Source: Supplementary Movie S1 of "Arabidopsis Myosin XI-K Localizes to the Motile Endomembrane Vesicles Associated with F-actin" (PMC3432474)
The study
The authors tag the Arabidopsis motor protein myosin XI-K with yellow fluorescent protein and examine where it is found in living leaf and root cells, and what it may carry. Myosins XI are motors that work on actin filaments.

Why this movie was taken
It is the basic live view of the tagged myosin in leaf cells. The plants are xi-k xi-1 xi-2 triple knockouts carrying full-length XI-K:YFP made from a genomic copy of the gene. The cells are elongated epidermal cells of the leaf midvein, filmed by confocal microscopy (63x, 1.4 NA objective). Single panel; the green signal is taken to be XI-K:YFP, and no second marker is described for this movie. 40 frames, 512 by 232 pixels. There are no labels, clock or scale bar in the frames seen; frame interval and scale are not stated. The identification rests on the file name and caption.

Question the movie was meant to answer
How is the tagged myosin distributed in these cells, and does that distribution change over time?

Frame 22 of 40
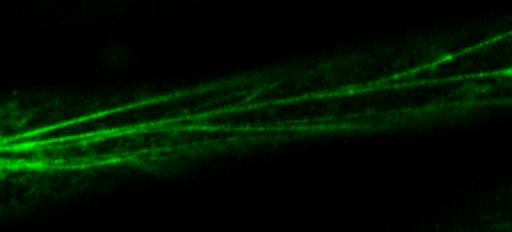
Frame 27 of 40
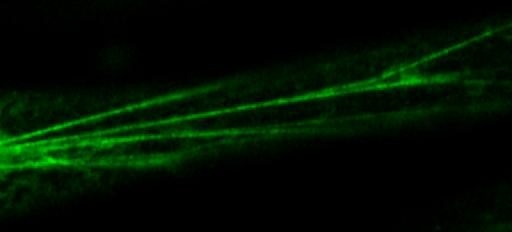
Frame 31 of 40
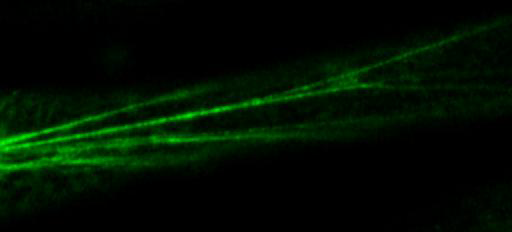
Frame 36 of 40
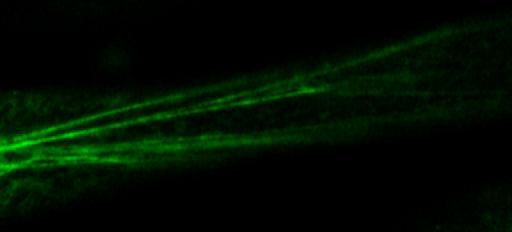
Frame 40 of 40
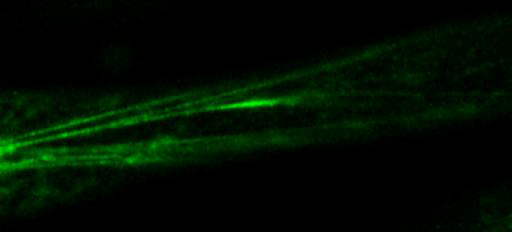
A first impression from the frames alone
A diffuse motor-rich patch condenses into a compact bright body, then stretches into a streak while moving toward the bright convergence. Frames show: XI-K:YFP is a broad, weak patch in 37, a short bright body in 38 and a long streak with a faint tail in 40, when it is the brightest object in the field despite general dimming. It advances several percent of the visible cell length per frame, faster than the earlier mass. Established: myosins XI bind membrane carriers and help drive streaming. Inference: motor-bound membrane may gather at the site where the bundle has just unzipped, then be drawn out along one cable, as pulling on a deformable compartment (ER sheet, clustered vesicles) would do. A static motor coat on actin does not explain this sequence. The brightening could come partly from rising into focus.

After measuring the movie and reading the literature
A bright myosin-rich body sliding along one cable
Once, in one plant cell, a faint patch of tagged motor protein is followed by a compact bright body that slides along a cable and lengthens into a streak, but its summed light at least doubles as it goes, so it is more likely a moving clump of cargo entering the imaged slice or gathering more motor than material simply condensing on the spot.

What cannot be tested comes first. This is one event in one cell, filmed in a single plane with one colour at the very end of the movie. There is no z-stack, membrane marker, drug treatment or second XI-K:YFP leaf movie. The cause therefore stays open.

What is seen is solid. Tagged myosin XI-K forms a faint patch behind a retreating cable fork in frame 37, a compact bright body in 38, a brighter and longer one in 39 and a streak in 40. It is the only body of its contrast and size right of x=150 in all 40 frames. It lengthens from 21 to 61 px because its front moves 34-40 px per frame and its rear 14-20. Saturation and repeated frames are ruled out.

The first reader asked whether its summed light is conserved, as condensation would require. From 38 to 40 it rises 2.0-3.2-fold, whatever the box, baseline or display curve tried. Simple redistribution therefore does not explain the later growth. The step from patch to body is less clear: the sums in 37 and 38 lie within the ordinary fluctuation of the measure (sd 15.8k), the upstream region loses about 12k as the patch leaves, and the shapes match poorly (r 0.47). Early condensation is thus weakened, not excluded.

I favour a ready-made bolus of motor-bearing cargo sliding obliquely into the slice (about 55%). It moves with the fine beads on that cable, which average about 45 px per frame, and is no faster. It narrows from 13 to 6 px, though not smoothly. A 15% brightening of the neighbouring cell at frame 37 hints at a small shift of the section, while other cables in the same cell stay flat or dim. The alternative, beads merging into a slower body that is then drawn out, has about 22%. A rear speed close to the fork's (about 14.5 px per frame) would suit it, but no bead was followed into the body.

Of five other movies opened, none shows this sequence. The two XI-K:YFP ones are root hairs. In Movie 2, SCAMP2 vesicles bulge along a leaf strand and give an even larger local rise (x4.9), so passing bulges are ordinary, although those are not much brighter than their strand.

The paper's text, Figures 2 and 3 and Table S1 describe small motile bodies, patches and overlap with motile ER, but not this event. Nearest later work opened covers the myosin-MyoB compartment and myosin XI moving with ER strands. What is left as new is one measured instance of a large, lengthening body: a case of known streaming cargo.

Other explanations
(1) Recruitment or merging of beads onto a slower body, with drawing-out (about 22%). For: light rises; beads at ~45 px/frame could pile into a rear moving 14-20. Against or missing: no bead was followed into the body. (2) First reader's in-plane condensation then stretching (about 13%). For: the region right of x=330 loses about 12k at 37->38, comparable with the 18.5k excess at 38, so the patch could supply much of the frame-38 body, and the summed light in 37 is too near noise to test conservation there. Against: the further 2-3-fold rise to 40, and r 0.47 for 37->38. (3) Rigid oblique rod entering the plane: included in the favoured reading, not excluded; gradual entry alone can make the rear seem slow and the object seem to stretch. (4) Autofluorescent or other organelle such as an ER body (about 5%). Spindle shape fits; paper's root images show ER bodies scarcely overlapping XI-K:YFP. Single channel, not excluded. (5) Gain, small stage or focus jump, codec effects (about 5%). Saturation and repeated frames excluded; the neighbour-cell step at 37 keeps a small focus shift open.

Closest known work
Nearest opened: PMC3432474 (source, opened): same movie; motile XI-K:YFP bodies and patches on F-actin. New here: only a measured single instance of a much larger body lengthening and brightening. PMC4591342 (opened, passages): myosin-MyoB compartment moves at ~3 um/s along actin and drives flow; no shape change found by word search of deform/stretch/elongated/shape. PMC7689712 (opened, passages): GFP-Marchantia myosin XI structures move along F-actin with motile ER strands; same cargo idea, no single-body shape change. PMC2504477, PMC13680970, PMC3792037: not opened, abstracts only.

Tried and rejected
The tenfold rise and the claim of no focus change in my first draft: the null (sd 15.8k) swamps the 37 and 38 sums, and the neighbouring cell steps up at 37, so both were narrowed. Saturation and duplicated frames. Display gamma 0.5-2.2 as the sole cause of the 38-40 rise. Single-pair bead velocities were noise (-59 to +58), so only the 14-pair average with shuffled null is used; the same averages also show a weaker slow peak near -10. The windowed-rise measure is not specific: it gives x4.9 in Movie 2 when a bulge passes beside the strand (window mean 12.8, 73.5, 31.9 in frames 19-21), more than the x2.29 here; Movies 3-5 give at most x1.65 in one frame. Strand-bulge peaks in Movie 2 reach only 1.4-1.8 times the local median.

